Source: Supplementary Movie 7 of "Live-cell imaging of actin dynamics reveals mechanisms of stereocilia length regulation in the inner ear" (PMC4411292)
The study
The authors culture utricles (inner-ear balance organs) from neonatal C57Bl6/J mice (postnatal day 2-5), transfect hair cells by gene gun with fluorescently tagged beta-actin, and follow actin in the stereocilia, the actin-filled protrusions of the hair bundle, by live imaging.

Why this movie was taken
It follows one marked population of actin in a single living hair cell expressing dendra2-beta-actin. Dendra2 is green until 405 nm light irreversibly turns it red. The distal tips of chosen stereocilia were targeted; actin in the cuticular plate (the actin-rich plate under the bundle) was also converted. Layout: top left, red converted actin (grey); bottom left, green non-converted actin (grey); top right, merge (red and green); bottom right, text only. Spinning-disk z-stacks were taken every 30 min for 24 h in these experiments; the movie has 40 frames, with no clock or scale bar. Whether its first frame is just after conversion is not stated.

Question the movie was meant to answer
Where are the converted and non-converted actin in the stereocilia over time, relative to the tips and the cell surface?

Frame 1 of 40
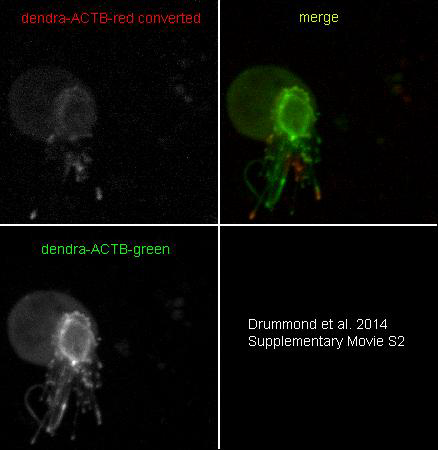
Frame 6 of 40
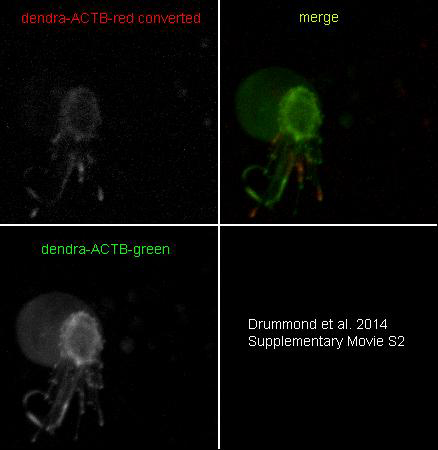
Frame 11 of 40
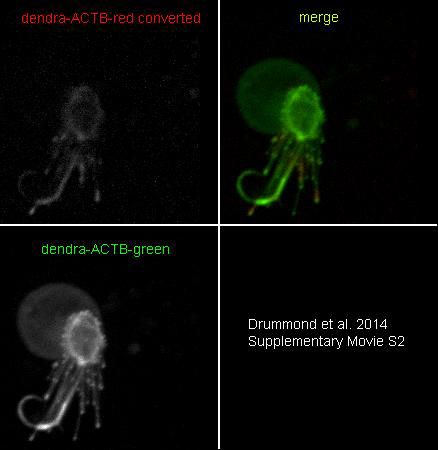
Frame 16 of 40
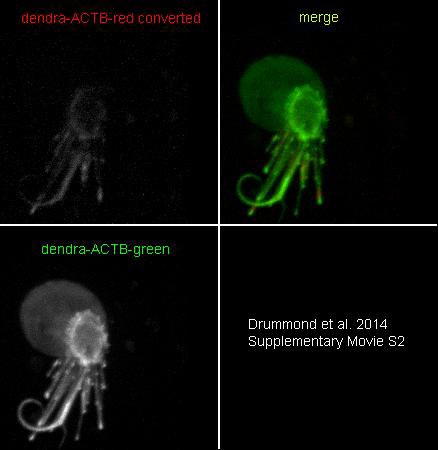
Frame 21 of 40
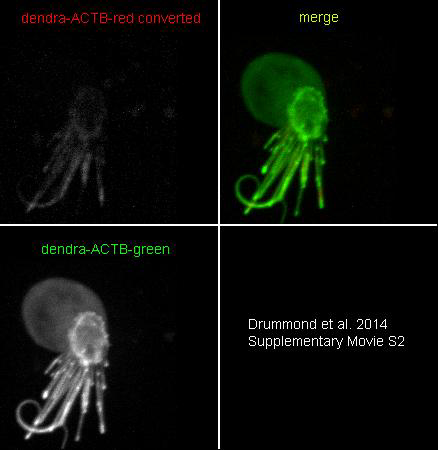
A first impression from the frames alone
Two stereocilia with marked tips in one bundle behave differently: one outgrows its mark, the other shows no clear new end. Seen: in the stereocilium farthest from the curl, converted actin starts at the tip and stays near its original distance from the cell surface, while an end of mainly non-converted actin forms beyond it, about 30% of the starting length by frame 40. In the other, converted actin is still close to the distal end late on, with no comparable new end. Known: stereocilia actin filaments have barbed ends at the tips, and other work places most turnover there. Inference: elongation is set tip by tip, perhaps by differences in capping, tip-link tension or row identity. The 405 nm dose could also have disturbed one tip, so the growth need not be normal development. Overlap with the curl makes the second stereocilium the weaker half of the comparison.

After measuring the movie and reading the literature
Both marked stereocilia grew beyond their marks
In the one filmed hair cell, 2 of 2 stereocilia with colour-marked tips grew new, mostly unmarked ends beyond the mark, so the claim that one of them did not is wrong, and the source paper already plots both.

What could not be tested comes first. The movie is a 2D projection of one cell, so true lengths, and the cause of any difference between tips, are out of reach. My base marker, the cuticular plate edge, shifts by several pixels, and an attempt to see unequal growth in one cell of Movie 1 was inconclusive.

The claim was that of two stereocilia with photoconverted tips, one outgrows its mark and the other makes no comparable new end.

The first half holds. In the stereocilium farthest from the curl (S2), the converted band stays near y=195 while the green tip edge advances smoothly from 199.7 to 219.7, on a shaft of about 62 px. The new end carries about a third of the converted-to-non-converted ratio of the mark (0.09 versus 0.29). No second stereocilium is seen sliding past.

The second half does not hold. A curled process carrying both colours crosses S1's mark around frames 9-29, then lies on its tip. Around that crossing, the mark falls behind the tip: 2.5 px at frames 1-4, 6 at 13-15, 9 at 27-29, 16 at 38-40, stable when my hand-picked points are jittered. The segment beyond is again poor in converted actin (0.11 versus 0.31). So 2 of 2 tip-marked stereocilia made a new end.

How unequal they are is less clear from the pixels. Mark-to-tip gains are similar (about 13 versus 16-17 px), while S1's tip gains only 7 px from the plate centre against S2's 20 px advance. The curl inflates late S1 values. A third, central converted structure barely changes its end, but its identity is uncertain.

The source paper settles the point better than the movie. This is the Fig. 5b cell, and Fig. 5c plots these same two tips from 3D data: about 10.5 to 11.5 um and 7.8 to 9.7 um, with both converted boundaries flat. It agrees that both grow, S2 more. One mismatch: the plot shows tip 2 nearly flat to about 8 h, whereas my projected tip has moved 4-5 px by frames 11-15. The text attributes the gain to non-converted actin added distal to the mark and names 'asynchronous elongation', with damage or overexpression left open as causes.

Tip-by-tip control by capping, tension or row is thus untested inference. The nearest outside result opened is the loss of neighbour-length coordination in tip-link mutants (PMC10101650), which concerns fixed cochlear cells.

Verdict: growth beyond the mark is real in both, already plotted; the 'no new end' reading came from overlap with the curl. Nothing established is new.

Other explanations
1. Only S2 grows (first reader). Against: checks and Fig. 5c. For: curl overlap on the S1 tip late. About 5%.

2. Both grow about equally. For: mark-to-tip gain 13 versus 16-17 px. Against: tip to plate centre +7 px and Fig. 5c. About 12%.

3. S2's end is another stereocilium sliding past. Against: smooth advance from the marked tip; the visible neighbour ends near y=194 at f40. About 3%.

4. Tilt or projection. Mark-to-tip distance grows about fourfold in S2 while the mark stays near its place in the image, which tilt cannot do; tilt could explain part of S1's 7 px and the scatter in the plate edge. Under 3% as the whole cause.

5. Brightening or saturation. The S2 trend is present at f1-21, before saturation rises. Expected widening about 1 px (inference). Under 2%.

6. 405 nm dose, gene-gun damage or overexpression caused the growth or the difference. Not excluded and untested here. The authors raise damage and overexpression and report asynchronous elongation in EGFP-actin cells without photoconversion; my own check of one such cell was inconclusive.

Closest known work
Nearest, opened: PMC4411292 (source): same cell, same two tips, both growths plotted. Nothing established is left as new; only the absence of a sentence comparing the two.

PMC10101650 (passages opened): tip-link mutants lose coordination of adjacent stereocilia lengths; fixed cochlear inner hair cells, not live marking.

PMC12215623 (passages opened): new actin enters at tips, then around a stable core; no paired tip comparison in the passages read.

PMC5407859 (passages opened): transduction current stabilises transducing rows; a candidate cause only.

PMC4523390 and PMC8793668: tried, not openly available, unchecked.

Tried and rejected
S1 red peak during the curl crossing (contaminated). The thin middle process as a no-growth control (its edge drifts about 5 px and is noisy early). The left neighbour of S2 as an unmarked growing control (width step not trackable). Plate centre and plate edge as absolute bases (drift about 16 px, edge shifts 147 to 137 to 141). Movie 1 lengths of one cell: my 2D measurement did not cleanly show unequal growth, so my earlier by-eye reading of a check is withdrawn.

